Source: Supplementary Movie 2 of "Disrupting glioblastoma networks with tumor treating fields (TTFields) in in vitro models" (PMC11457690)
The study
The authors expose patient-derived human glioblastoma cells in culture to tumor treating fields (TTFields), which are low-intensity, intermediate-frequency alternating electric fields, and examine cell morphology, the cell network formed through thin protrusions called tumor microtubes, and calcium signals.

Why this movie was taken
It is part of the live calcium imaging in two-dimensional monocultures, here of the BG5 line. Cells are loaded with the calcium-sensitive dye Rhod-2AM (red, brighter when calcium rises) and filmed by confocal microscopy. After an opening text card, two panels play side by side: left, an untreated sample ("w/o TTFields"); right, a separate matched sample after 24 h in the Inovitro Live device ("24h TTFields"; 200 kHz unless otherwise noted in the paper, frequency not given on the movie). Recordings last 10 min, about 1.52 s per frame by the methods, played at 20x. Scale bar 100 µm. Microtubes are not labelled in the frames.

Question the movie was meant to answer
What are the spontaneous calcium dynamics of BG5 cells with and without 24 h of TTFields, and do they differ?

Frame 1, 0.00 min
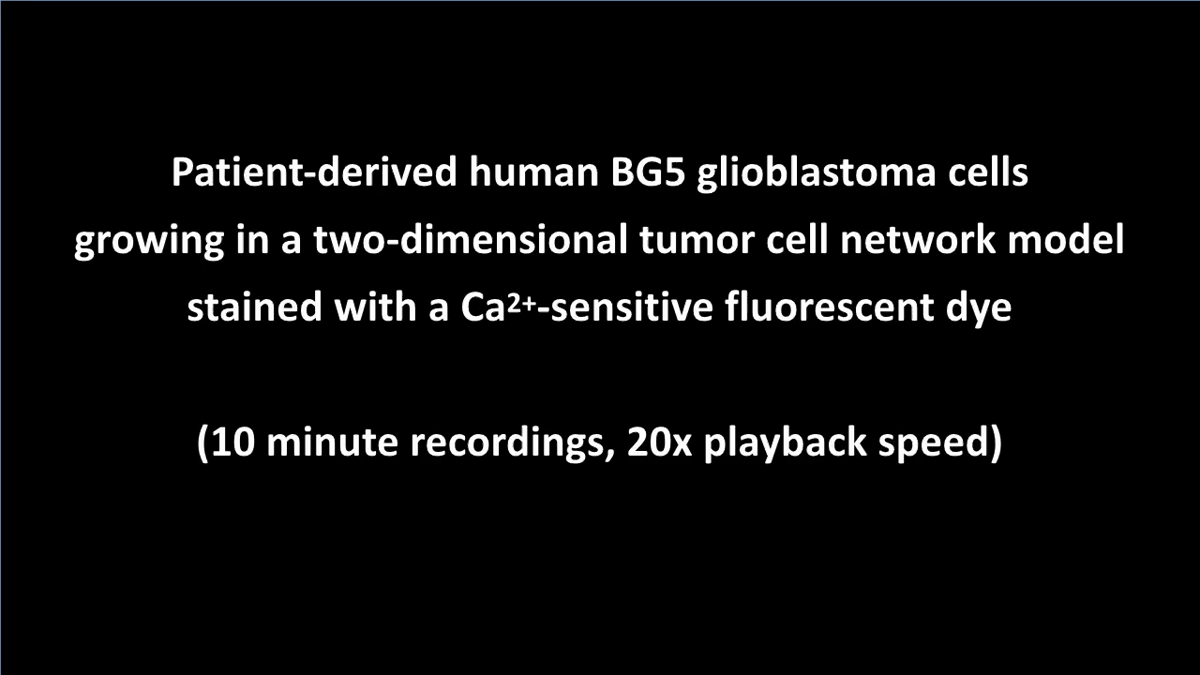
Glioblastoma cells can work as a communicating network rather than as isolated cells. In other work, they extend thin, actin-rich tumor microtubes that join neighbouring cells, partly through connexin-43 gap junctions. Calcium rises in these cells when the ER releases it through IP3 receptors or when it enters across the plasma membrane, and pumps then clear it within seconds to tens of seconds. IP3 and calcium passing through gap junctions, or ATP released outside the cells, can carry the signal to neighbours. A few periodically active cells, paced by the KCa3.1 potassium channel in published work, can drive such networks and support tumor growth.

Here BG5 cells carry Rhod-2, which brightens as calcium rises. Because the AM form can also collect in mitochondria, resting brightness is not a pure measure of cytosolic calcium; transient rises within a cell are more informative. The comparison asks whether 24 h of alternating fields changes how many cells fire, how often, and how well neighbours coordinate. The two samples are separate, so this is not a before-and-after view of the same cells.

The opening card names the BG5 network model and the dye but shows no cells, so the system's activity state is still unknown.

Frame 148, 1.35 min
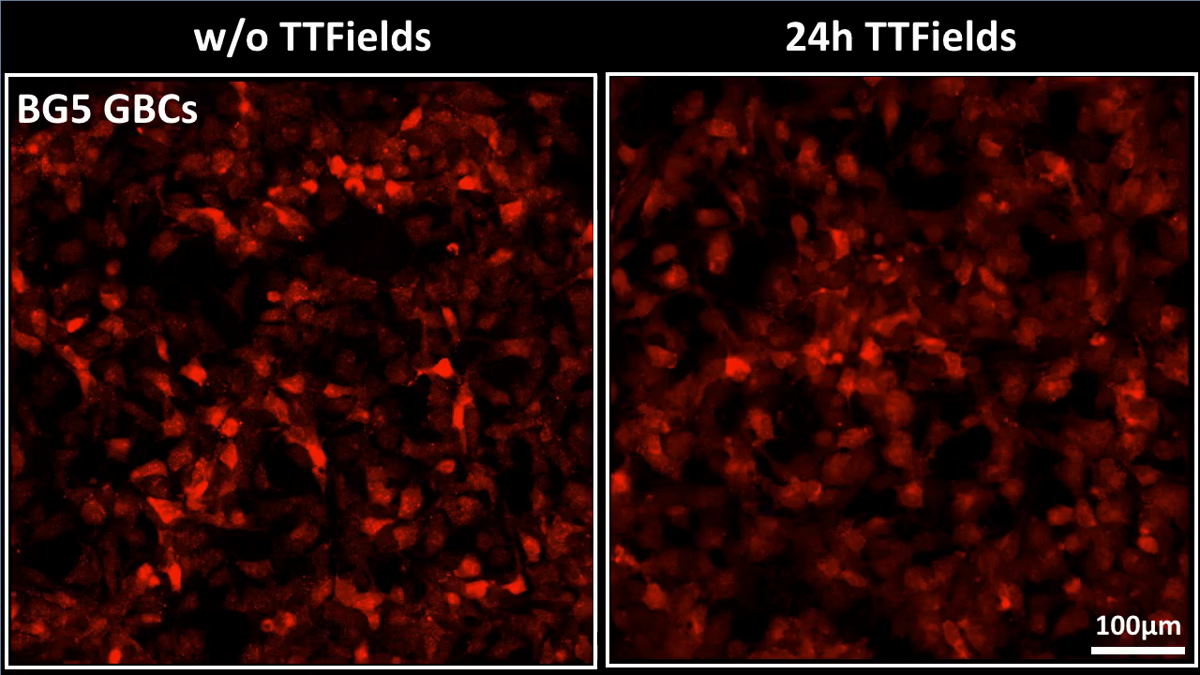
Both BG5 cultures form dense sheets with cell-free gaps, so most cells lie close enough to touch or reach neighbours, the arrangement a calcium network needs. The treated sheet is still crowded after 24 h of fields, so any later difference in firing is unlikely to come simply from wholesale cell loss.

Within each sheet, Rhod-2 brightness varies from cell to cell. The untreated culture has more strongly bright cells, some spindle-shaped or drawn out into processes and some in tight clusters, beside dim neighbours. Most treated cells have a more even, intermediate signal, with fewer standing out. Bright cells could be caught in a calcium rise or hold a higher resting level, but uneven dye loading, dye in organelles (perhaps the fine specks in dim cells) or a different focal plane would look similar.

This is the first view of cells, so it sets a baseline: no transient, spread between neighbours or field effect on calcium can be read yet.

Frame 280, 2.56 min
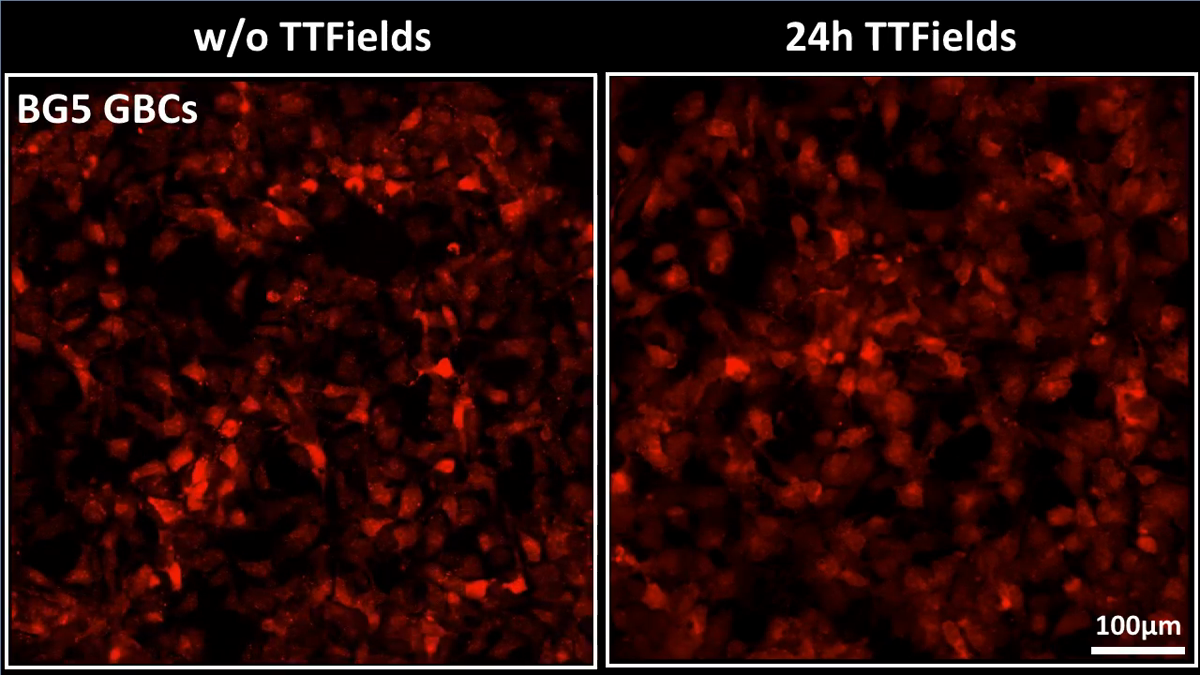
Untreated BG5 cells are firing spontaneous, repeated calcium transients, and about two thirds of sampled cells rise at least once in this interval. One rounded cell near the centre flares from about 1.43 to 1.76 min and again from 2.23 to 2.53; a branched cell peaks near 1.7 and 2.6. The rounded cell's onsets are about 56 s apart (the labels also count the opening card, so true intervals run about a sixth longer than label differences). Two flares cannot establish a rhythm. Other cells cycle every 10 to 20 s, with shallow rises on an already raised signal, as if calcium is released again before pumps have cleared it.

Members of a cluster of elongated cells peak together near 1.5 min and most peak again near 2.56. In between they rise and fall on their own schedules, so this may be coordination through gap junctions or ATP, or fast rhythms that happen to overlap. No sheet-wide wave appears. Some cells stay bright throughout, from dye loading or high resting calcium.

In the treated sheet only about 2% of sampled cells rise, including a few near opposite edges of the field. Far fewer cells therefore appear active after 24 h of TTFields, though this short comparison cannot show cause.

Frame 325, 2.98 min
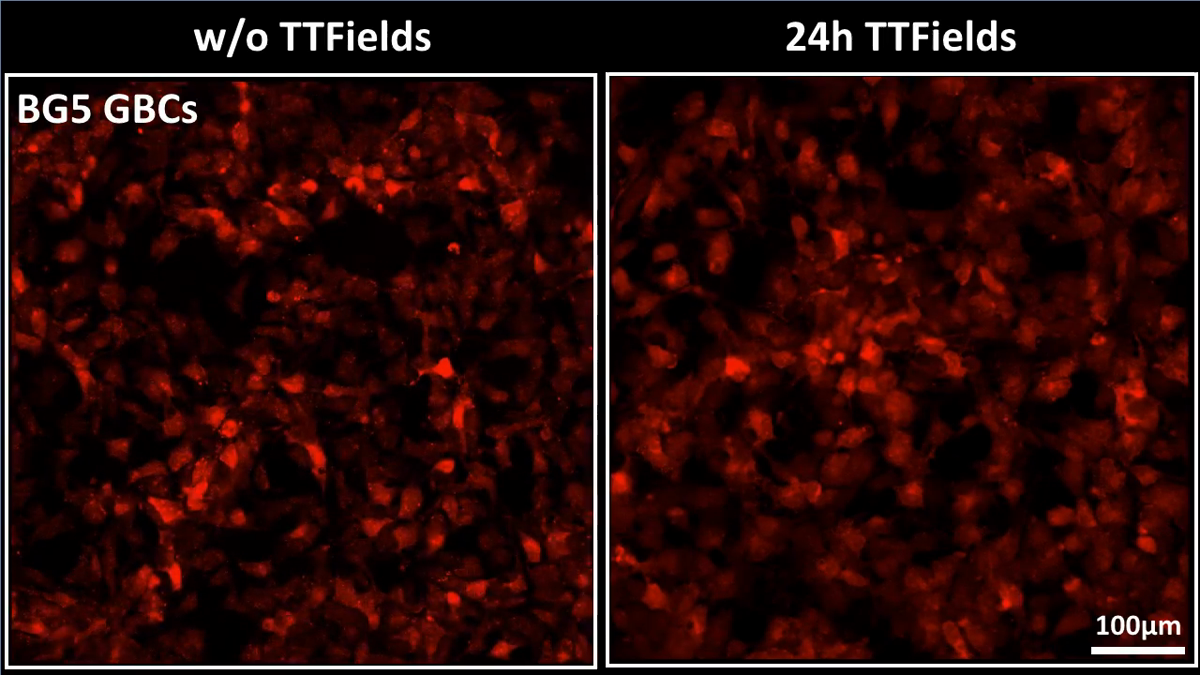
The untreated BG5 cells keep firing, mostly out of step with one another. An elongated cell near the upper edge brightens at about 2.70 min, stays bright to 2.84 and is fading by 2.90. A cell in the row above the large gap peaks near 2.8, while its bright neighbours barely change. Most rises here last roughly 8 to 15 s at half height, which fits brief calcium release or entry followed by clearance.

The elongated cluster loses brightness unevenly: several members dim by 2.98 while at least one is bright again. Each cell therefore sets its own recovery, and any coupling among them is at most partial. The cell above the gap repeats after only about 20 to 25 s, so paces well under a minute sit beside the slower ones. Several cells stay bright throughout and cannot be counted as firing yet.

Most treated cells hold the same Rhod-2 level, but a few fire clear transients. A cell toward the lower right and another by the near edge, some 250 µm apart, both peak near 2.78, and two central cells rise briefly. The treated sheet can thus raise calcium and its dye can report it, so its quietness reflects rarer firing in most cells rather than absent loading.

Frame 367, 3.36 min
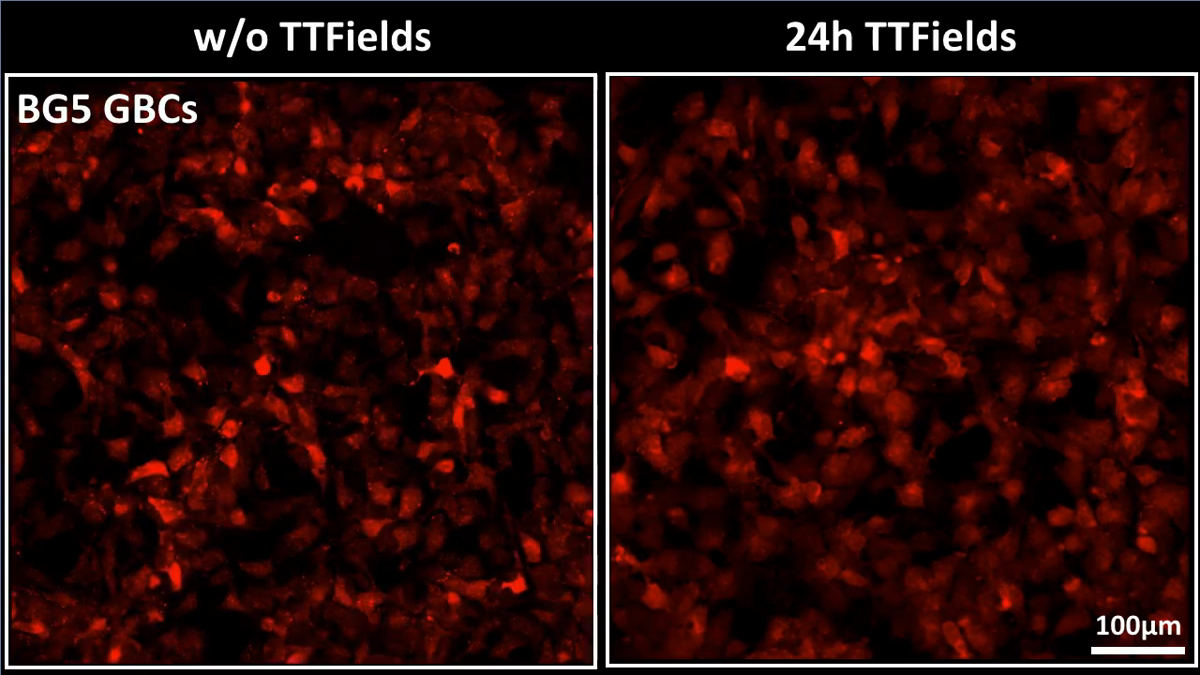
The untreated culture now gives better evidence for a periodically firing BG5 cell. The rounded cell near the centre, dim at 2.98 min, climbs from about 3.11 and is at full brightness by 3.17, about 61 s after its previous onset, which came about 56 s after the one before. It stays bright to 3.36. Three similarly spaced flares fit repeated calcium release and refilling, possibly the pacemaker behaviour reported elsewhere through KCa3.1 (PMC11269341), but nothing here identifies that channel or shows this cell driving others.

Neighbours keep different timing. One cell at the right flares at 3.10 and has faded by 3.17, while a crescent-shaped cell beside the elongated cluster brightens from 3.17 onward. A cluster member dims by 3.10, recovers by 3.17 and is dim again by 3.36. Near the lower edge, one cell is bright at 3.17 and a neighbour about 50 µm away brightens by 3.30, which could be local transmission or coincidence.

No treated cell fires a clear transient in this interval; the few that rose just before have dimmed again.

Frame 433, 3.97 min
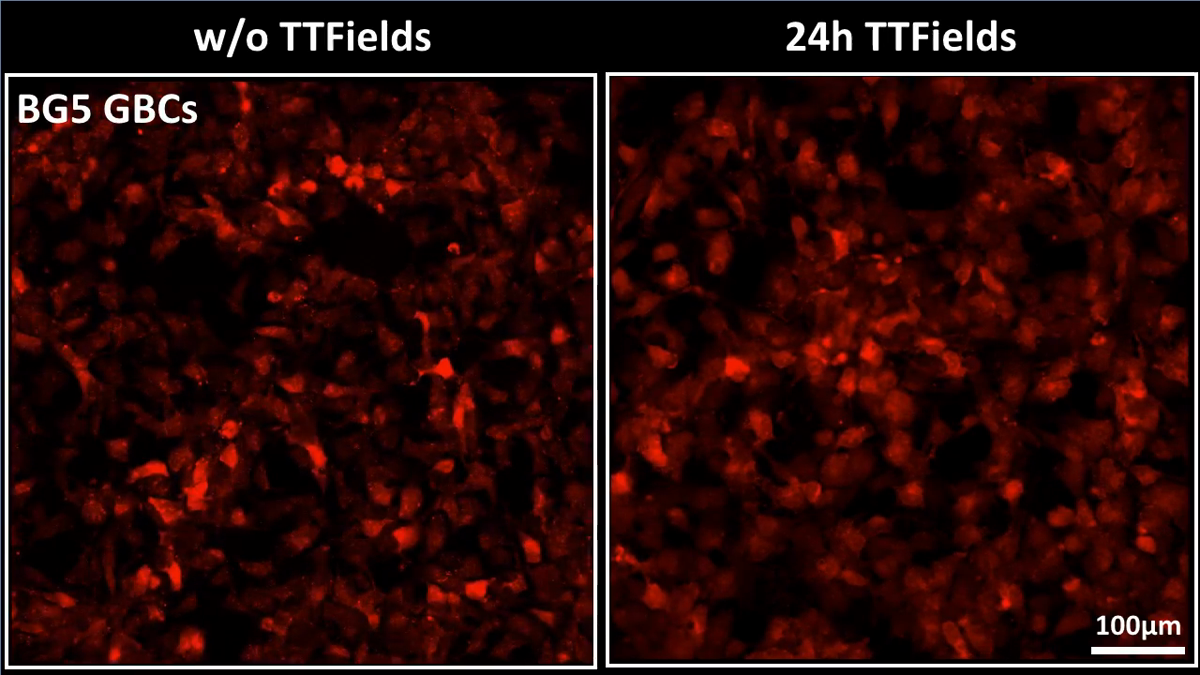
The untreated BG5 cells keep cycling calcium, and several repeat faster than the rounded cell, whose flares come about a minute apart. That cell is dim by about 3.47 min and still dim at 3.97, about when its next flare would be due, so its rhythm is neither confirmed nor broken. One cell in the row above the large gap peaks near 3.5 and again at 3.97, about 33 s apart, already slower than its pace near the start. A member of the dense group toward the lower left is bright at 3.46 to 3.56, fades and is bright again at 3.97. These two are over 300 µm apart with quiet cells between, so their similar timing is probably coincidence. A thin, hooked cell or process next to a steadily bright cell brightens from 3.87 on, showing that the rise reaches a narrow extension.

Most treated cells are steady, but about ten of some 220 sampled rise. The clearest are a cell toward the lower right near 3.77, one near the left edge near 3.86 and one near the upper edge near 3.9. The left-edge cell and another by the opposite edge repeat about two minutes after their earlier rises. A minority of treated cells therefore still runs a slow calcium rhythm, which favours rarer firing over a wholly unresponsive dye.

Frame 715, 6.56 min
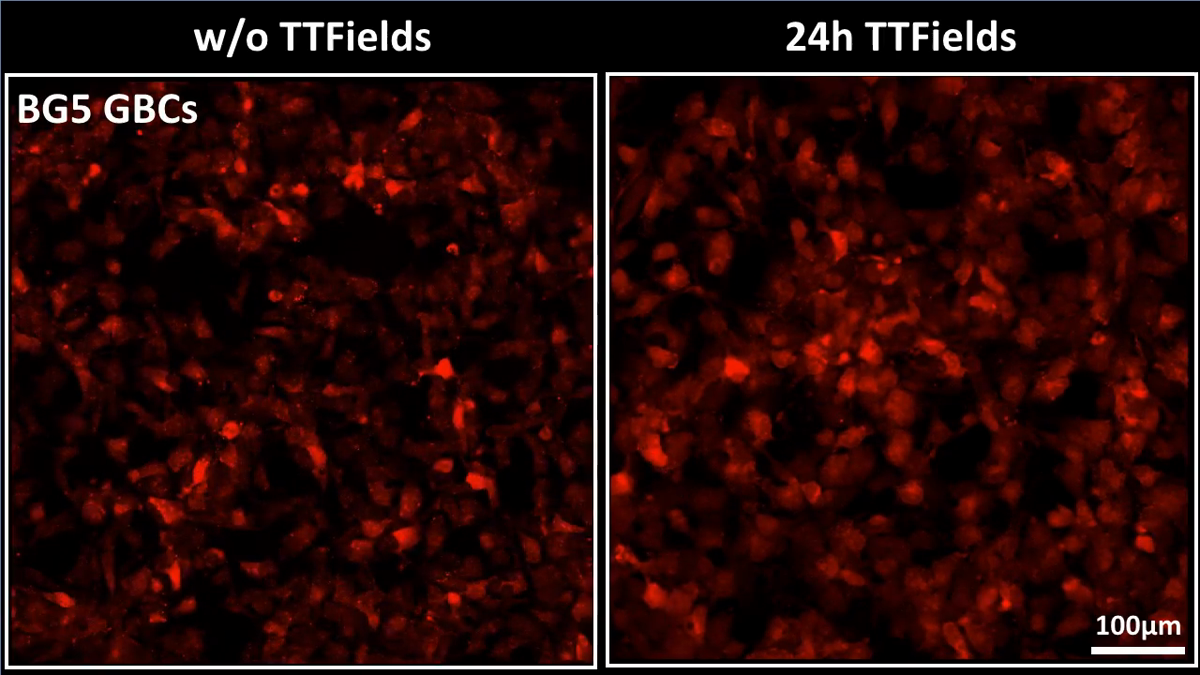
The untreated BG5 culture keeps oscillating, and its cells have different and changing periods. The rounded cell near the centre flares from about 4.19, 5.26 and 6.09 min, so its intervals run from about 58 to 75 s: a persistent but loose rhythm. A cell in the row above the large gap peaks near 5.3, 5.9 and 6.3 min, 30 to 40 s apart, well slower than its 10 to 20 s pace near the start. Some neighbours that looked steadily bright, one in that row and one in the elongated cluster, now break into separate spikes with troughs between. Their earlier brightness was therefore at least partly sustained high calcium, not dye loading alone. Longer intervals and fuller recovery suggest a weakening drive for release or refilling, which the movie does not identify.

Many members of the elongated cluster are bright together around 6.1 to 6.4, though independent rhythms would produce nearly this much overlap. The hooked process lights again near 6.2. Still no wave crosses the sheet.

About a fifth of treated cells fire at least once. An elongated central cell brightens at 5.80 to 5.95, and a lower-right cell, about 150 µm from the one bright at 3.97, rises at 5.8 to 6.3. Calcium signalling is therefore sparse after TTFields but spreading to more cells, although separate samples cannot prove cause.

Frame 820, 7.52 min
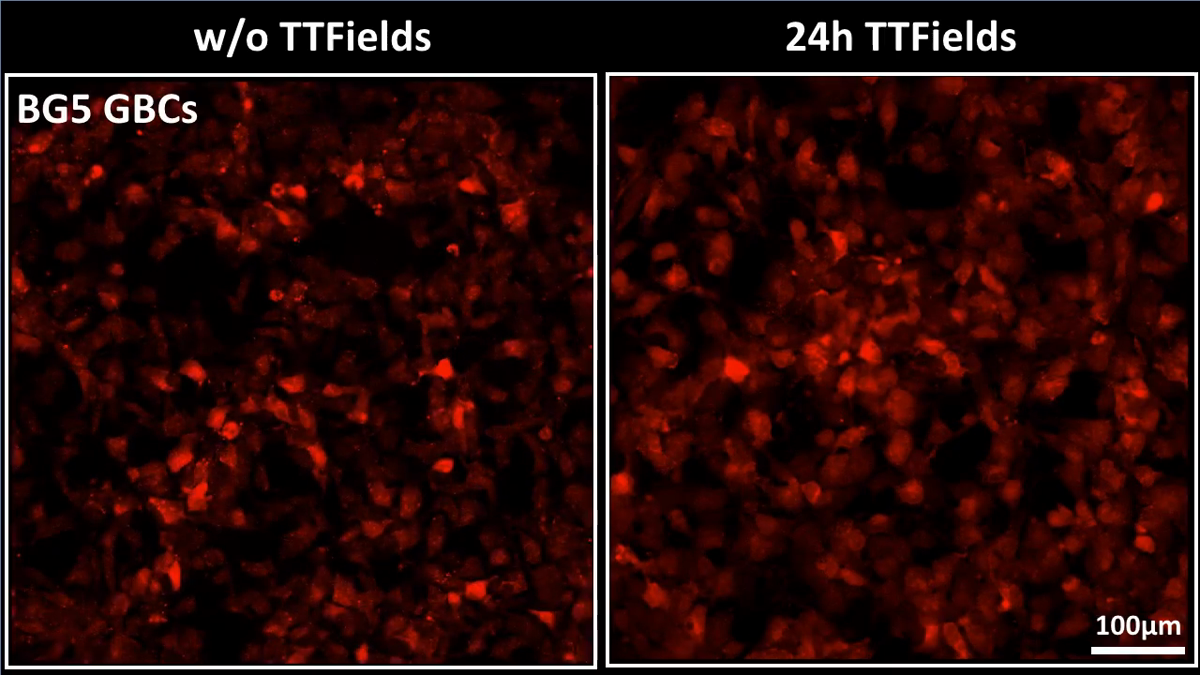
The untreated BG5 cells keep firing, and many in one neighbourhood are briefly bright at once. At least five cells in and just above the elongated cluster, spread over roughly 150 µm, are dim at 7.36 min and bright by 7.52. They rise in a staggered order, an elongated member fading as the cell below it and several above brighten. Gap-junction coupling or released ATP could link such neighbours, but about half the cells there being bright together is close to what unlinked rhythms reach by chance, and no spreading front is resolved. One cell at the edge of this group was already bright at 6.88, so its own interval is about 45 s.

The rounded cell near the centre flares again at 7.00 to 7.25, about 64 s after its last onset. A cell above the large gap peaks near 6.8 and 7.36, about 39 s apart, so its pace has slowed further.

Most treated cells remain steady, yet about one in nine fires. A lower-right cell flares at 7.0; it also fired near 2.8, 4.4 and 5.6, so it repeats every 1.5 to 2 min. Several cells scattered across the sheet rise within about 15 s of it, and another near the upper right is bright by 7.52. Repeated signalling thus survives TTFields in a minority of cells, with slower rhythms than in the untreated sheet.

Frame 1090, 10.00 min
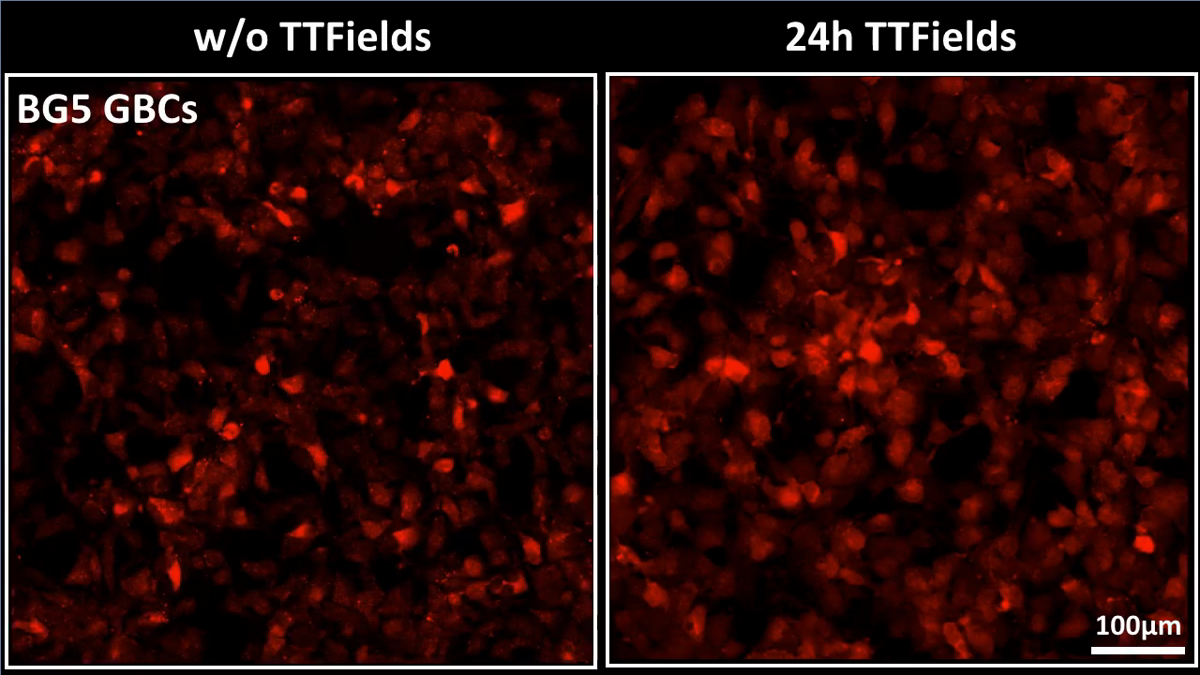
The untreated BG5 cells are still firing spontaneously, each resetting at its own pace. The rounded cell near the centre flares from about 7.91, 8.84 and 9.78 min, now a steady 65 s apart, so its slow rhythm has lasted the whole recording. Fast cells have slowed: those that cycled about every 20 s early on now take 30 to 40 s, with deeper troughs between spikes. Elongated cells left of the large gap repeat in different phases. The hooked process lights from 9.70 onward.

About half the elongated cluster is bright near 8.87, almost none by 9.1, and a few members by 9.39. Such swings are only slightly larger than independent rhythms would give, so coupling remains possible rather than shown.

The treated sheet is now clearly more active than at the start: about 30% of sampled cells fire in this interval. From about 8.6 to 9.05 min, central cells brighten one after another across roughly 150 µm, an elongated cell first, then cells beside and below it. This could be signal passed between neighbours, or a chance sequence. A central patch lights together at 9.4 to 9.6, and a central curved cell and the lower-right cell are bright at 10.00. Local group activation therefore survives TTFields here. Signalling is still sparser than without fields, consistent with suppressed excitability, though separate samples and differing dye loading leave the cause open.

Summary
BG5 glioblastoma cells raise calcium through store release or membrane entry, then clear it. Gap junctions or released ATP could pass the signal between neighbours, but this movie identifies no route. After the text card, Rhod-2 shows about 90% of sampled untreated cells firing, mostly asynchronously, from 1.35 to 10.00 min. Most rises last roughly 8 to 15 s at half height. (The labels count the card, so true intervals run about a sixth longer than label differences; seconds here are corrected.) A rounded central cell starts flares near 1.43, 2.23, 3.11, 4.19, 5.26, 6.09, 7.00, 7.91, 8.84 and 9.78 min, about every 65 s. Fast cells begin with shallow cycles every 10 to 20 s, then slow to 30 to 40 s with deeper troughs. Cells of an elongated cluster are at times bright together, but little more than independent rhythms would allow, and no wave crosses the sheet.

The treated sheet is crowded and starts almost silent. About 2% of sampled cells fire before 2.56 min and about 30% after 7.52. Its rises are slower, about 20 s at half height, and repeating cells take roughly 1 to 2 min. Central cells light in sequence near 8.6 to 9.05 min and as a patch near 9.4 to 9.6.

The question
The movie answers partly. Both samples show spontaneous calcium activity, and they visibly differ. About 77% of untreated cells fire three or more times, against about 11% of treated cells, of which only about a third fire at all. The difference is strongest early and narrows as treated cells become active. The S24 companion movie points the same way, with about 87% of cells active without fields and 47% after. Activity is thus reduced, not abolished. A loss of coordination is not shown: beyond immediate neighbours, untreated cells are hardly correlated, and group activation occurs in the treated sheet too. One field per condition, separate cultures, unequal resting signal and no pre-treatment recording prevent attribution to TTFields. Replicate fields with cell counts, frequencies and correlations are needed.

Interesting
Untreated cells keep different paces, with the roughly 65 s rounded cell beside faster ones. It may be a pacemaker or simply an independent oscillator. Its repetition is certain; a driving role is not. Ablating it, or blocking KCa3.1, while measuring neighbours' timing would test this.

The two cultures drift in opposite directions. Untreated fast cells slow, some steadily bright cells break into spikes, and mean Rhod-2 signal falls by about a quarter; treated cells become more active while their mean signal rises about 5%. The trends are clear here, their cause is not. Untreated cells could be settling after handling, or losing dye to bleaching. If fields were off during imaging, treated cells could be recovering; light exposure is also possible. Longer recordings with sham controls and varied illumination would separate these.

Treated cells share a more even, intermediate resting signal. This could mean altered resting calcium, or differences in dye loading, compartmentalisation or focus. In other glioblastoma lines, brief TTFields raised calcium through Cav1.2, and the rise outlasted the field by more than 10 min (PMC6356873), so quieter firing after 24 h need not mean lower calcium. A ratiometric indicator, with ionomycin calibration and an ATP challenge, would separate resting calcium, dye response and store competence.

